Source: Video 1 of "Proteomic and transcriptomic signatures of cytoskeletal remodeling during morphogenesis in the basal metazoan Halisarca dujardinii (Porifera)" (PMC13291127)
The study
The authors compare larvae, adults and cell aggregates of this Arctic demosponge, using transcriptomics, proteomics and imaging. Aggregates are made by dissociating adult sponges into single cells and letting these reaggregate in vitro.

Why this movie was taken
To watch living, dissociated cells together with active proteasomes. One field, no panels: confocal fluorescence over a grey transmitted-light image (Zeiss LSM 880, 63x oil objective). Red is Me4BodipyFL-Ahx3Leu3VS (1 nM), a fluorescent probe that labels active proteasomes, added right after dissociation at 6 to 8 °C. The blue signal is not explained in the text; magenta may be red and blue overlapping. No inhibitor is mentioned for this recording. Methods say recording was done 1 h after dissociation. The printed clock runs from 00:00:00 to 00:03:04; its units are not given. The text describes 3 h of reaggregation, so it may be days:hours:minutes, but the paper also times individual frames in seconds. No scale bar is visible.

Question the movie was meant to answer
How do dissociated cells behave over time, and where and when does the active-proteasome signal appear in them?

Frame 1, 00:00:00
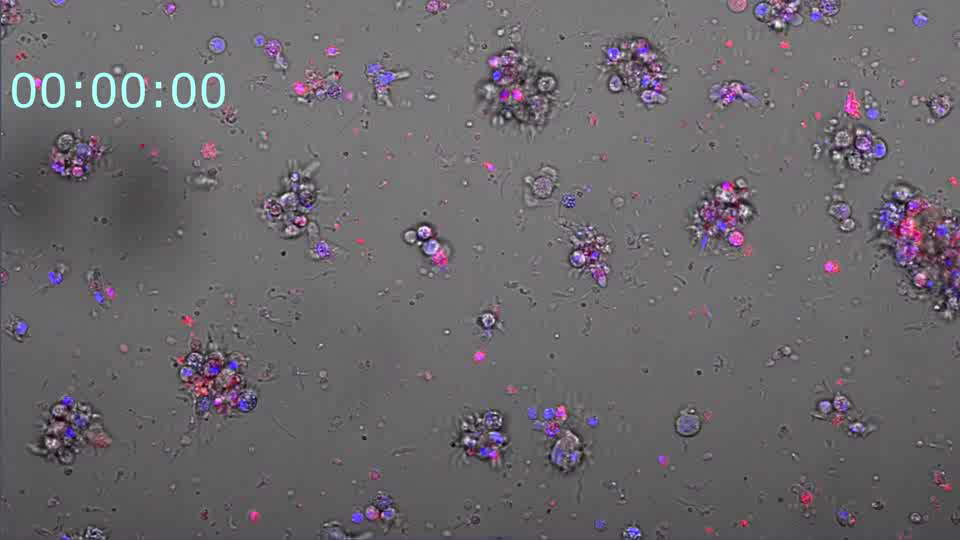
Halisarca dujardinii tissue can be taken apart into single cells that survive and rebuild multicellular aggregates. In sponges generally, motile cells explore with filopodia or lamellipodia, then adhere through surface molecules and calcium-dependent aggregation factors. This remodelling probably demands protein turnover, in which proteasomes degrade damaged and regulatory proteins. The Me4BodipyFL-Ahx3Leu3VS probe binds covalently to catalytic proteasome subunits, so its signal marks subunits that were active when they bound it, accumulates over time and need not fade if activity later falls. The movie asks which cells label, and whether labelling changes as they meet.

Aggregation is already under way, or some tissue fragments survived dissociation; one frame cannot separate these. Single rounded cells and pairs coexist with clusters of several to a few dozen cells and one larger mass at the edge of the field. Fine projections fringe many clusters and could be filopodia or choanocyte flagella. The cells differ in proteasome labelling: a few are intense, including one round cell on a cluster's margin and patches within the large mass, while neighbours carry little. Some signal lies on tiny free bodies, perhaps cell fragments or probe deposits. Many round cells carry the second, unexplained signal, which cannot yet be assigned to a structure or cell type.

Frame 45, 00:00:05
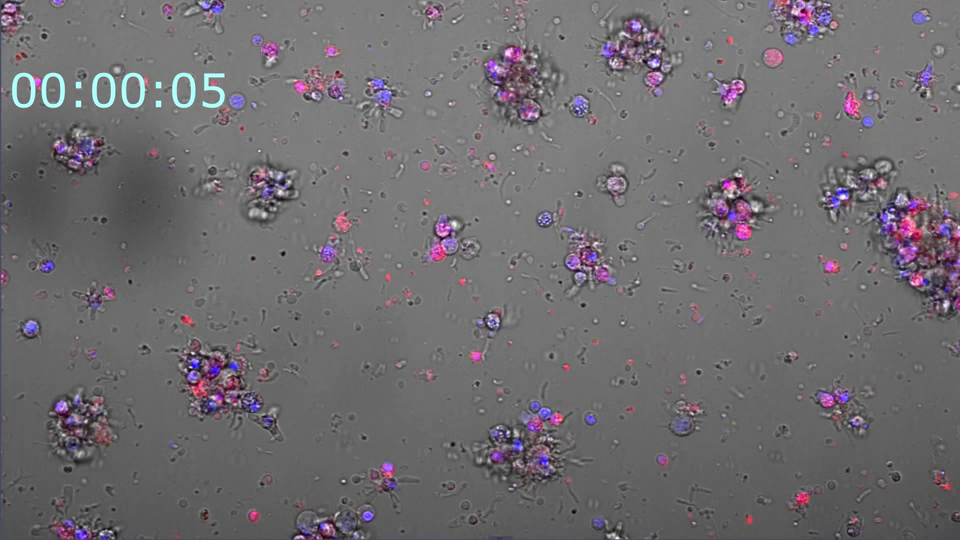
Dissociated cells are now visibly aggregating by reaching out, touching and fusing their groups. Low in the field, one cluster sends a stout process across the gap to its neighbour; the gap then closes and the two become one mass. The process probably adhered and shortened by actomyosin contraction, although crawling could also have brought them together. Another cluster has moved up against the large mass, and a large granular cell docks onto the small central group and stays. Contact is not always followed by merger: a single cell extends a process to a strongly labelled neighbour, yet the two remain separate.

Because nearby bodies stay in place, bulk flow is unlikely. Cluster fusion within five seconds would be implausibly fast, so the last clock digits are probably minutes. These changing extensions also favour motile protrusions over flagella for at least part of the fringe.

Proteasome labelling stays patchy, but the labelled area already creeps up by about a tenth. The second signal covers a steady area, so better focus is an unlikely cause; the probe is probably still binding. A second intense cell appears in the central group, but rotation or refocusing could have revealed it.

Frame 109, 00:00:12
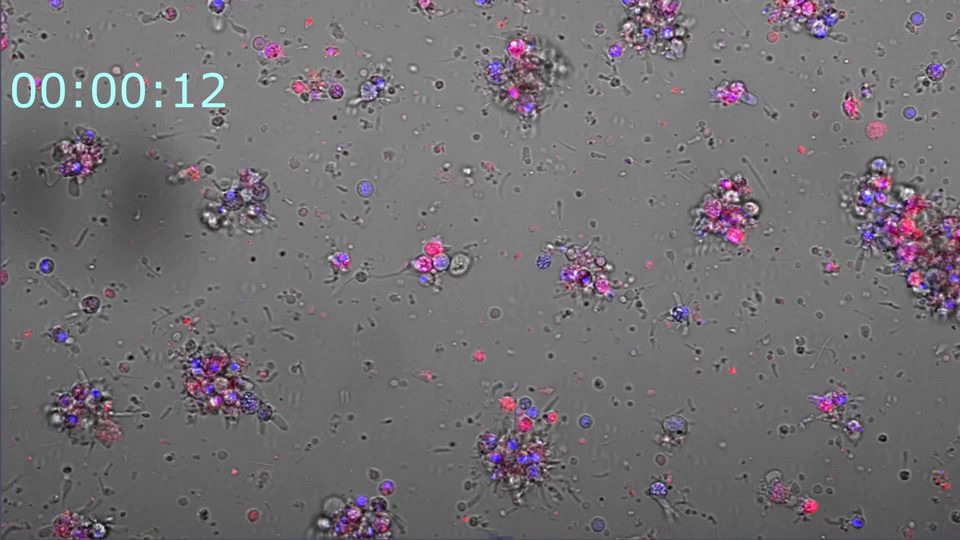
The aggregates are now growing in two ways: by capturing single cells and by joining other groups. A ragged, strongly proteasome-labelled cell crosses about six cell diameters of open ground and comes to rest against the outlying cells of the lower central cluster. Nearby bodies barely shift, so it probably crawled there, as fast amoeboid cells do on glass in dissociated cultures of this sponge (PMC11082956). Its irregular outline suits an amoeboid cell, perhaps an archaeocyte, but its type is unproven. Labelling need not mean proteasomes drive this movement. The satellite cluster beside the large mass has also become continuous with it.

Other contacts stay provisional. A small cell swings a long, thin process from pointing away to touching, or nearly touching, the central group; this could be a flagellum or an exploratory protrusion. The group pivots but holds together, keeping the large granular cell that docked on it. The single cell that had reached toward its strongly labelled neighbour has left it behind, so that contact did not become stable adhesion.

Labelling still differs from cell to cell, while the labelled area again grows by about a tenth; newly visible cells in clusters partly reflect changes in focus or rotation.

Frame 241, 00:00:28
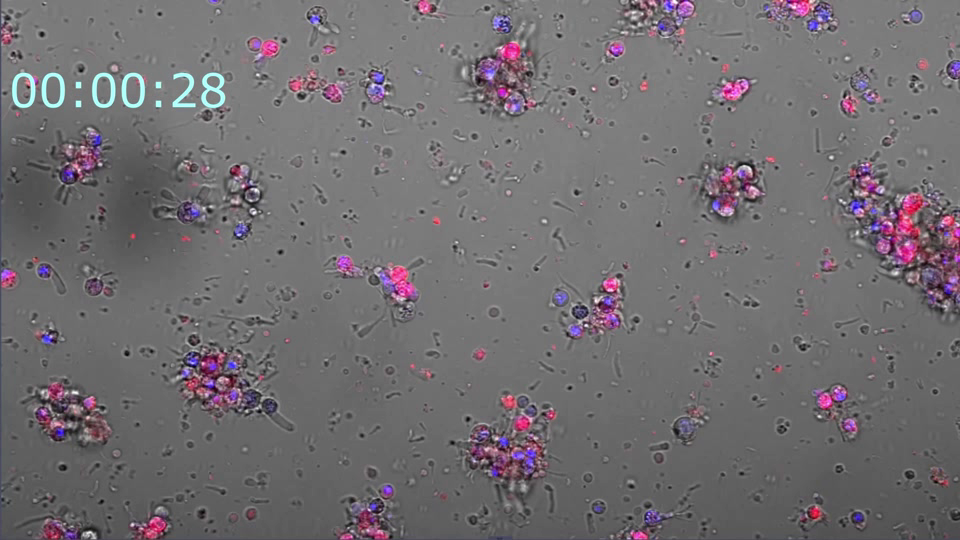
Adhesion is proving reversible: cells leave groups as well as join them. The cluster left of centre, a compact group before, loosens stepwise; one cell separates with a fan of projections and another sits apart below. Weak early contacts or active migration could explain this.

Meanwhile a smooth, round cell carrying the unexplained signal travels about a dozen cell diameters, passes the small central group without joining, and slows beside the next cluster, where a narrow gap remains. Neighbouring bodies stay put, so it moved itself, by crawling or perhaps with a flagellum too fine to see. Its proteasome label is faint, so strong labelling is not required for motility.

The small central group turns repeatedly and shifts up against a lone dark cell. Its projections widen outward, as beating flagella blurred during scanning would, although broad lamellipodia remain possible; this weakens my earlier preference for motile protrusions over flagella.

Proteasome label is now spreading through the population: the labelled area grows by about a fifth, and it covers some two thirds of the area carrying the second signal, against about half before. Lone cells gain label too, so contact is not needed. Continued probe uptake and binding is the simplest cause.

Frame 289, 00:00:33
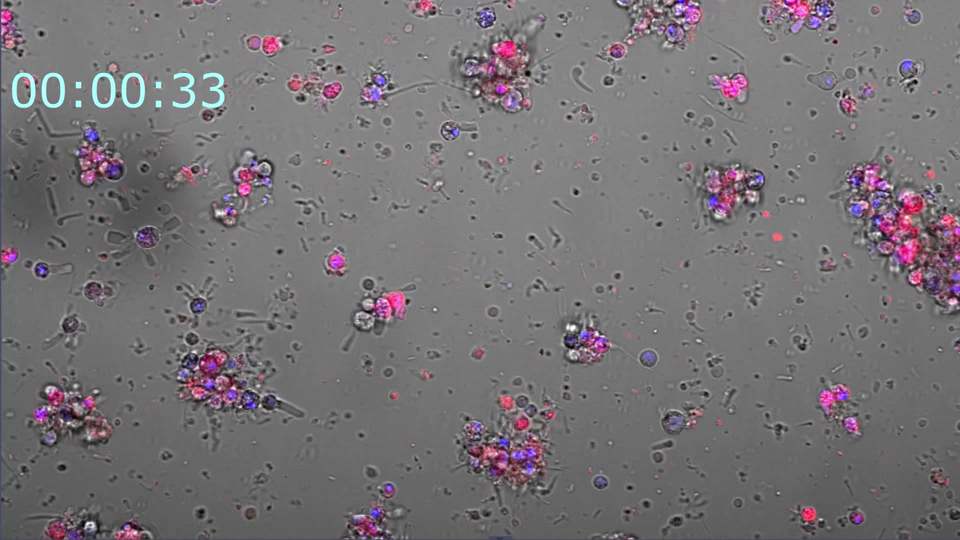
Individual cells keep exchanging between groups, while two small aggregates become more compact. Of the two cells shed by the loosening left group, one drifts farther off with projections all around it; the other appears to travel several cell diameters and now sits near the large cluster below. Leaving one group may therefore be a step toward another, if I have followed the same cell.

The small central group packs around the small dark cell it had met, with its large granular member still attached. The neighbouring group also tightens, taking in a dark cell from its edge. The smooth round cell that had slowed beside that group did not adhere; what is probably the same cell now lies alone on its far side. Another cell passes between two groups near the top without joining either, carrying a broad process.

A small group there shows a process that is wide at one moment and hair-thin at the next. This favours a beating flagellum blurred by scanning, so some travel I called crawling may be flagellar. Choanocytes freed from this sponge do swim by flagellum, while its amoeboid cells crawl on the glass (PMC11082956).

Proteasome label changes little over this short interval and stays with particular cells, in groups or alone.

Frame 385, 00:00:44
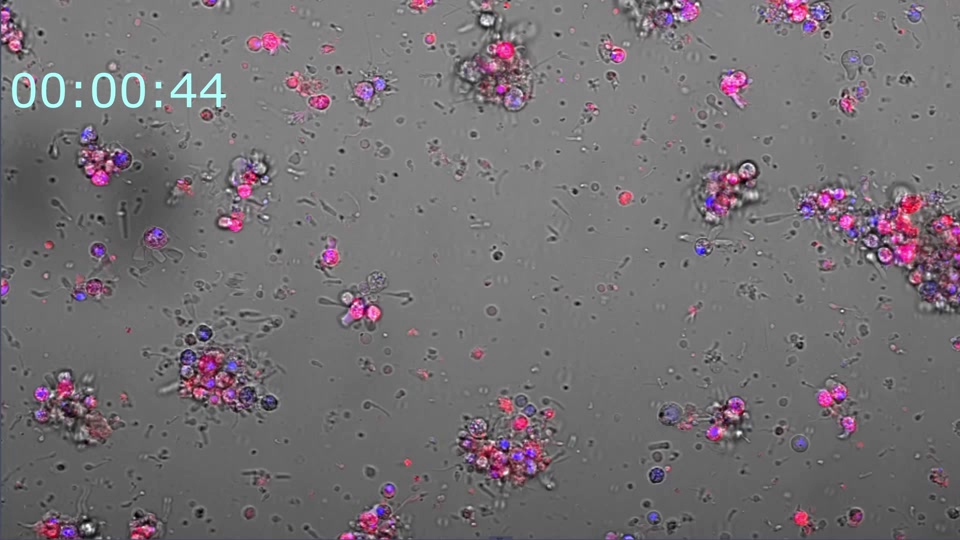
Whole groups, not only single cells, are now changing position. The group that the smooth round cell had bypassed travels about ten cell diameters and stops beside a large granular cell that has stayed in one place since the start. Its labelled cells hold together, but it loses the dark cell it had taken in, which ends alone beyond the granular cell; the smooth round cell touches the group late and is left outside it. Only some of its adhesions therefore bear the load of movement, which crawling or the combined beat of flagella could power. The large mass meanwhile swings out a lobe, largely the satellite cluster it captured earlier, toward the neighbouring group, roughly halving the gap. The steady advance suggests cells migrating or rearranging collectively, though passive swinging is possible.

Single-cell exchange continues. A lone cell settles at the upper margin of the large left cluster, and another joins a nearby pair, while a strongly labelled pair separates from a small group above.

A free cell's paddle-shaped projections change number and direction repeatedly, which fits flagellar blur, although short-lived lobopodia remain possible. Proteasome label keeps spreading, growing by about a tenth in area, in lone cells as well as groups; the separating pair's brightening may also reflect turning or focus.

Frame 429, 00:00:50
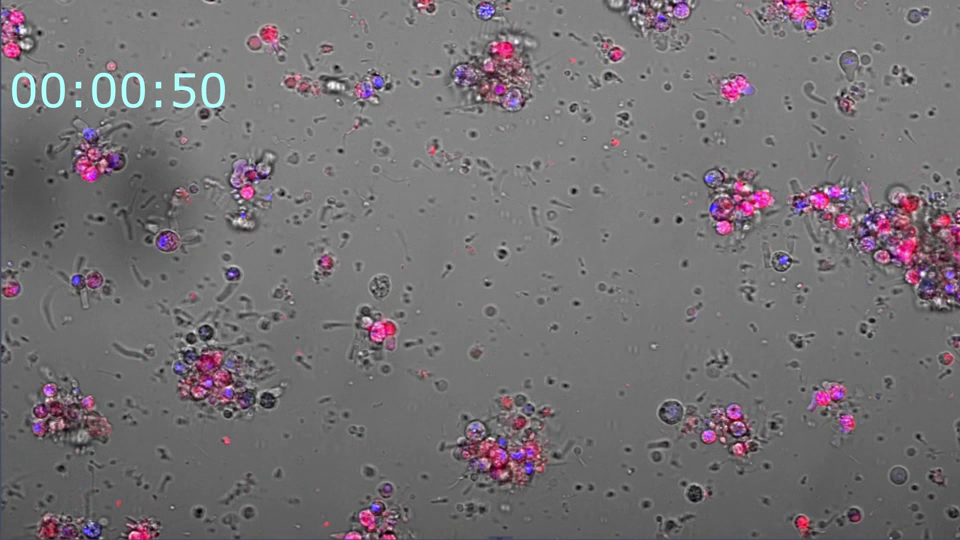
The large mass and its neighbouring group now almost touch. The advancing lobe moves little this time; instead the group presents strongly proteasome-labelled cells on its facing side late in the interval. It probably turned, bringing those cells into view, though new cells could have joined it. Closing a gap therefore seems to depend on both partners, and I see no fusion yet.

Elsewhere even a long-held contact fails. The small central group separates from the granular cell that had been attached to it almost since the recording began, over forty clock units, while its own labelled cells remain together. Duration of contact alone therefore does not make adhesion permanent. The group that travelled stays beside the other, large granular cell. A round cell, probably the same one throughout, travels about eight cell diameters in bursts with pauses, passing a larger cell without joining it; its trailing process fits flagellar propulsion.

A lone cell's strong proteasome label dims within one step. Covalently bound probe should not vanish so fast, so it more likely turned, left the focal plane or was replaced.

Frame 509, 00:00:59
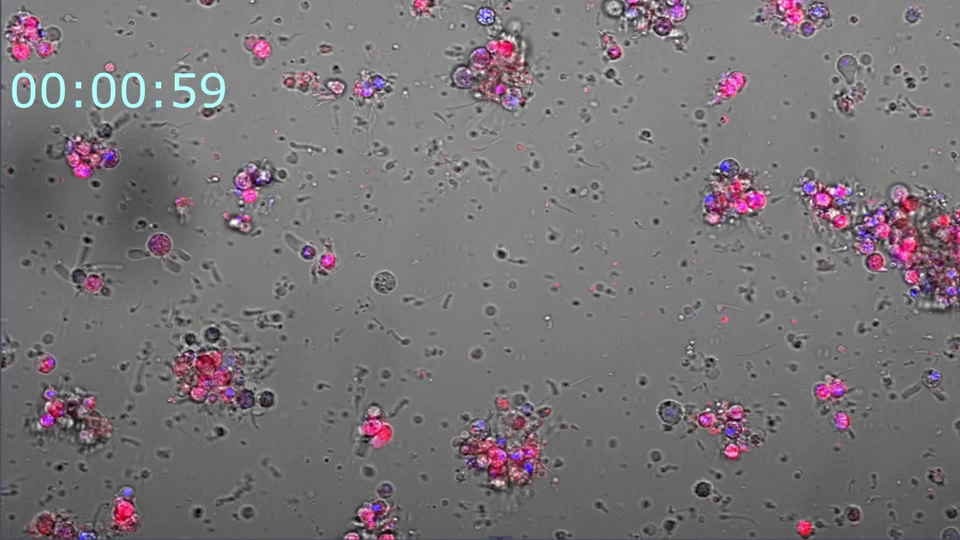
Groups and single cells are moving under their own power, and a flagellated cell now meets a labelled partner. The round cell I followed before covers several cell diameters with its process trailing, then slows beside a strongly proteasome-labelled cell, and the two end nearly touching. Its process swings round after arrival, which supports a flagellum that drives travel and keeps beating. Choanocytes are the only flagellated cell type described in this sponge (PMC4556153), so this is probably one; its straight-sided process may include the collar. Whether the two adhere is not yet clear.

The small central group leaves the granular cell behind and advances about six cell diameters, in uneven steps, with long processes trailing and a short, straight-sided one ahead. The stationary granular cell argues against flow, so flagella probably pull or push the group. A labelled cell also travels to just short of the lower left cluster.

The large mass and its neighbour have not fused: the neighbour turns and the gap widens slightly, so proximity alone is not enough.

The meeting cell's partner brightens before they come close, so contact did not trigger it; a focus change is likelier. Across the field the labelled area still grows by about a tenth.

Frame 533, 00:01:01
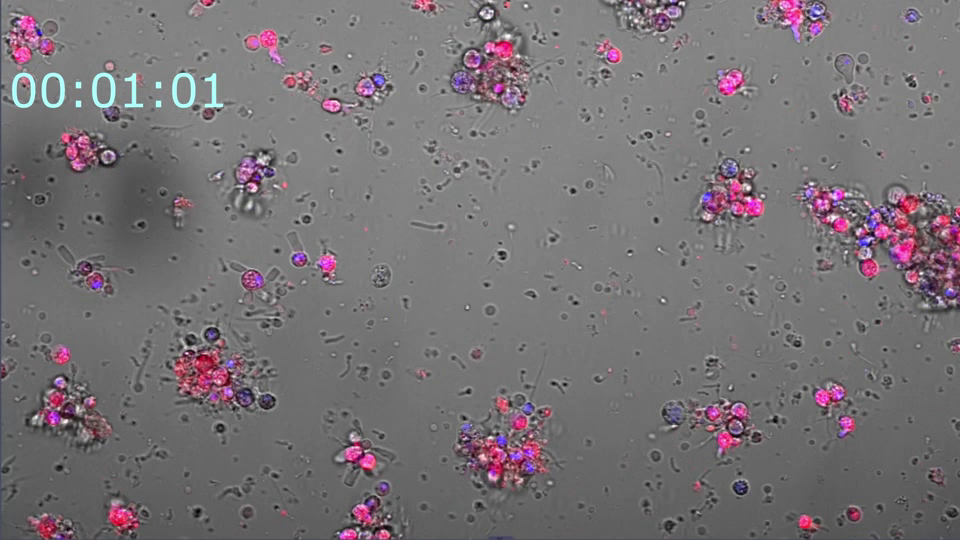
The meeting I left open has not become firm adhesion: the flagellated cell swings its process round and the gap to its proteasome-labelled partner widens slightly, though they stay neighbours. The contact was probably too brief, or touched too little adhesive surface, to hold.

A lone cell with paddle-shaped projections covers about four cell diameters in two steps toward this pair, while the granular cell beyond barely shifts, so it propels itself. Its projections change position at each step, which fits beating appendages. However, several separate paddles are hard to explain by the single flagellum of a typical sponge choanocyte; hidden companion cells or short-lived lobopodia remain possible, so my flagellar reading is less secure here.

The small central group shifts little and reorients without breaking up. The large mass and its neighbour still do not fuse.

Proteasome labelling stays cell-specific, with no general rise; individual cells that brighten also turn or move, so newly active proteasomes need not be involved.

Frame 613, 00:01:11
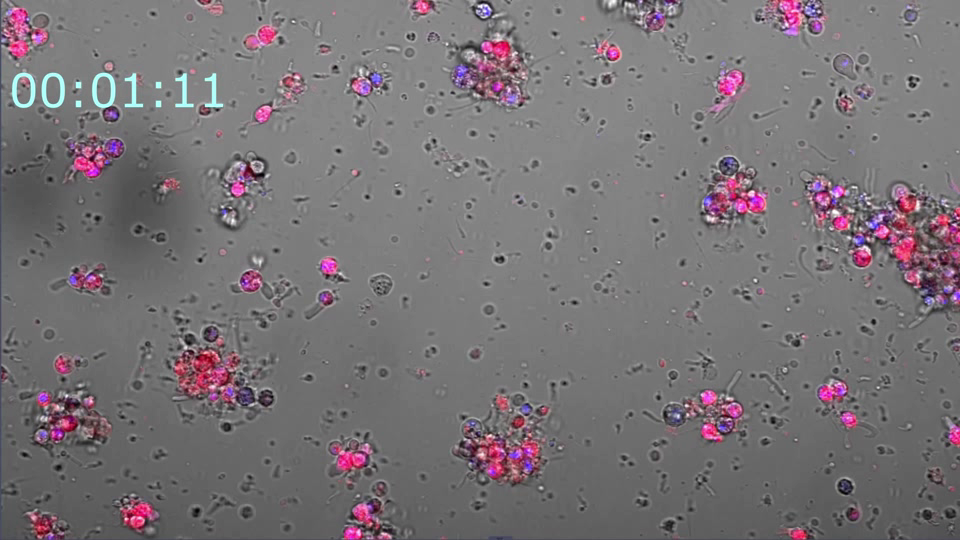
Contact still does not lead to lasting adhesion. The flagellated cell shifts around its labelled partner, comes close to touching, then ends about a cell diameter away. Its process mostly points away from the partner, so a flagellum beating behind it may keep pushing it in, while the surfaces fail to bond.

The cell with several paddles advances little. Small bodies stay beside it as it turns, so some paddles may belong to them, which eases my problem with a single flagellum. A nearby pair rotates but holds together, showing a bond that withstands its own motion.

Near the top left, a strongly labelled cell that had hovered at the edge of a small pale group now lies just over two cell diameters away. It bears thin processes at both ends, one still pointing toward the group, so it may not have let go completely. The large mass and its neighbour remain apart.

At upper right, a labelled group sweeps out long processes that faintly carry probe signal, perhaps cytoplasmic extensions rather than bare flagella. The spread of proteasome label has slowed to a few per cent.

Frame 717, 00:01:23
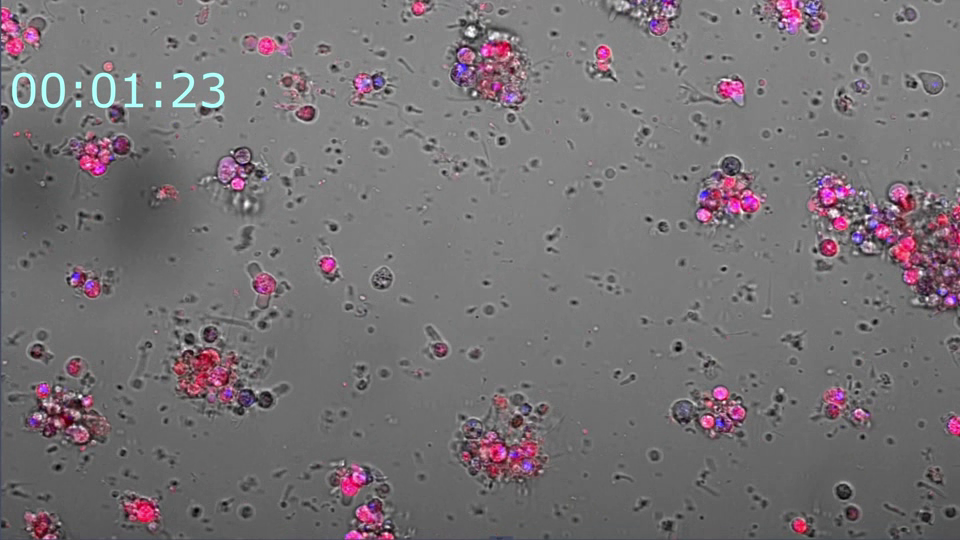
Encounters now end in different ways: one cell swims off, while two others settle beside neighbours. The flagellated cell finally abandons its proteasome-labelled partner, crossing about six cell diameters in one burst and then pausing with its process trailing, so that long meeting never became firm adhesion. Near the top left, the labelled cell that had left the small pale group swims on with thin processes fanned behind it, then turns back and comes to rest against the same group, so departure and return can follow within minutes, if the clock counts minutes. At lower right, a labelled cell closes on a pair and stays beside it, though firm adhesion is unproven.

This last cell's process swings through loops while faintly carrying signal, which weakens my view that signal-bearing processes are not flagella.

The neighbouring group with the large granular cell draws its scattered cells into a tighter rosette, probably by strengthening contacts. A strongly labelled cell shifts along the large mass's lower margin toward its lobe, perhaps crawling over its neighbours; the lobe still has not fused with the adjacent group. Proteasome labelling rises only slightly now.

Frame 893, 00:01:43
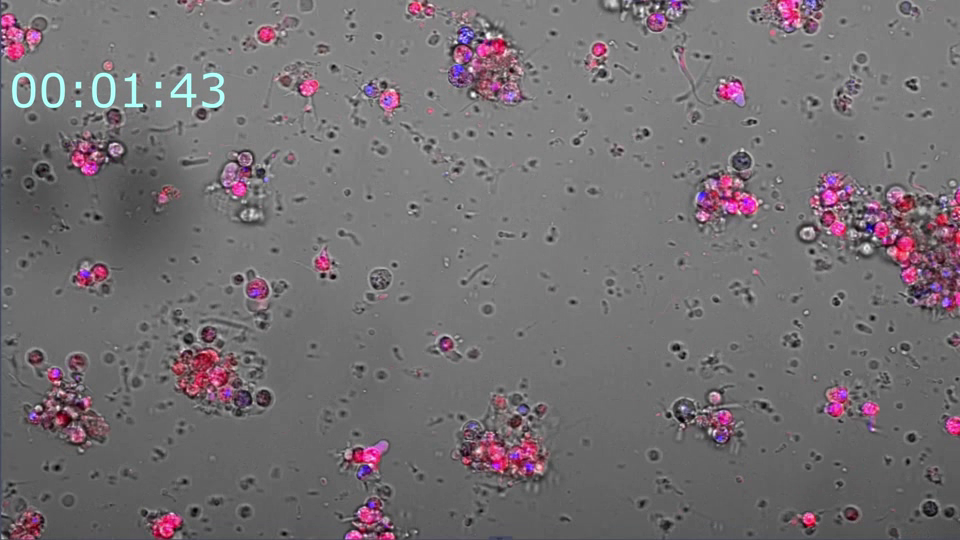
The aggregates are now in a quieter phase: established groups hold their cells and reshape locally rather than gaining many new ones. The large left cluster keeps the round cells at its edge throughout, so these adhesions outlast most earlier encounters. Near the bottom, a small labelled group draws about a cell diameter away from the cluster below, shuffles its members, then shows a broad lobe carrying probe signal. This may be a lobopodium or a choanocyte's collar, though blurred flagella remain possible.

The flagellated cell that left its partner barely travels. It brightens once in the proteasome channel and dims again, which fits turning or focus better than changing activity. By contrast, the upper-right labelled group shows a long, wavy, probe-bearing filament beside it, supporting flagella for those sweeping processes.

The rosette beside the granular cell looks looser and less labelled as it turns, so its earlier tightening may have been partly orientation. The large mass's lobe still has not fused with the adjacent group. The earlier spread of proteasome label has levelled off at about nine tenths of the area carrying the second signal; probe supply or free active sites may be running out, which says little about activity itself.

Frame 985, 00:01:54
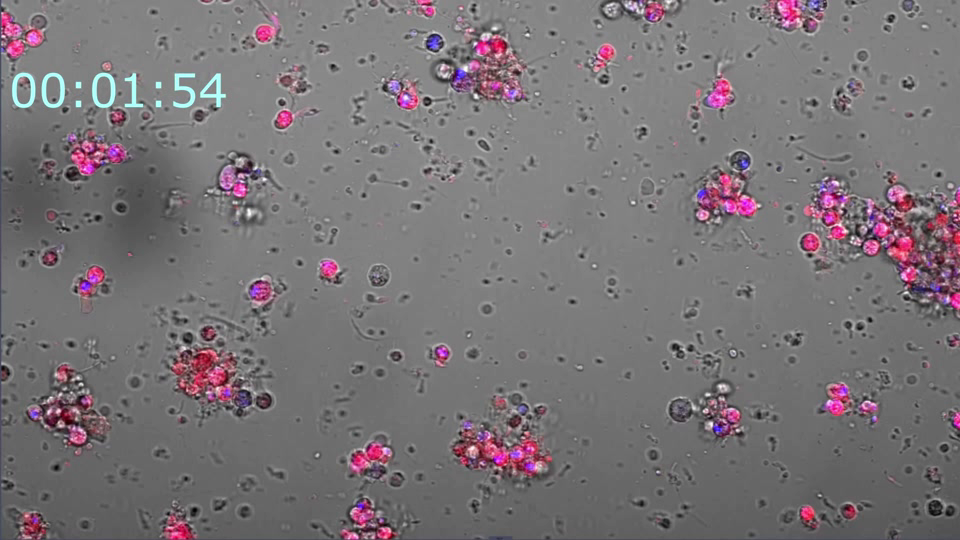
Cells are again leaving established groups, and the separations appear gradual and then abrupt. Near the top left, a strongly proteasome-labelled cell first works round the margin of a pale, granular group. Late in the interval it comes free and ends about two cell diameters away with a probe-bearing process trailing. Probably its flagellum or crawling overcame a few weak contacts. At the upper central cluster, a round cell with the unexplained signal also lifts off the edge.

Other contacts are only visits: labelled cells appear beside two small groups, then are gone. The lower group's broad lobe loses its probe signal and shortens, but a smooth, pale dome stays on the same side of the group to the end. That persistence argues against blurred flagella and fits a bleb, a lobopodium or a choanocyte's collar seen at another angle.

A similar wavy filament now lies free of any cell. Dissociated choanocytes of this sponge cast off their flagella, which then lie separately (PMC11082956), so a free filament is compatible with flagella.

A labelled cell appears at the large mass's lobe, by arrival or turning; fusion remains absent, and the proteasome label stays level.

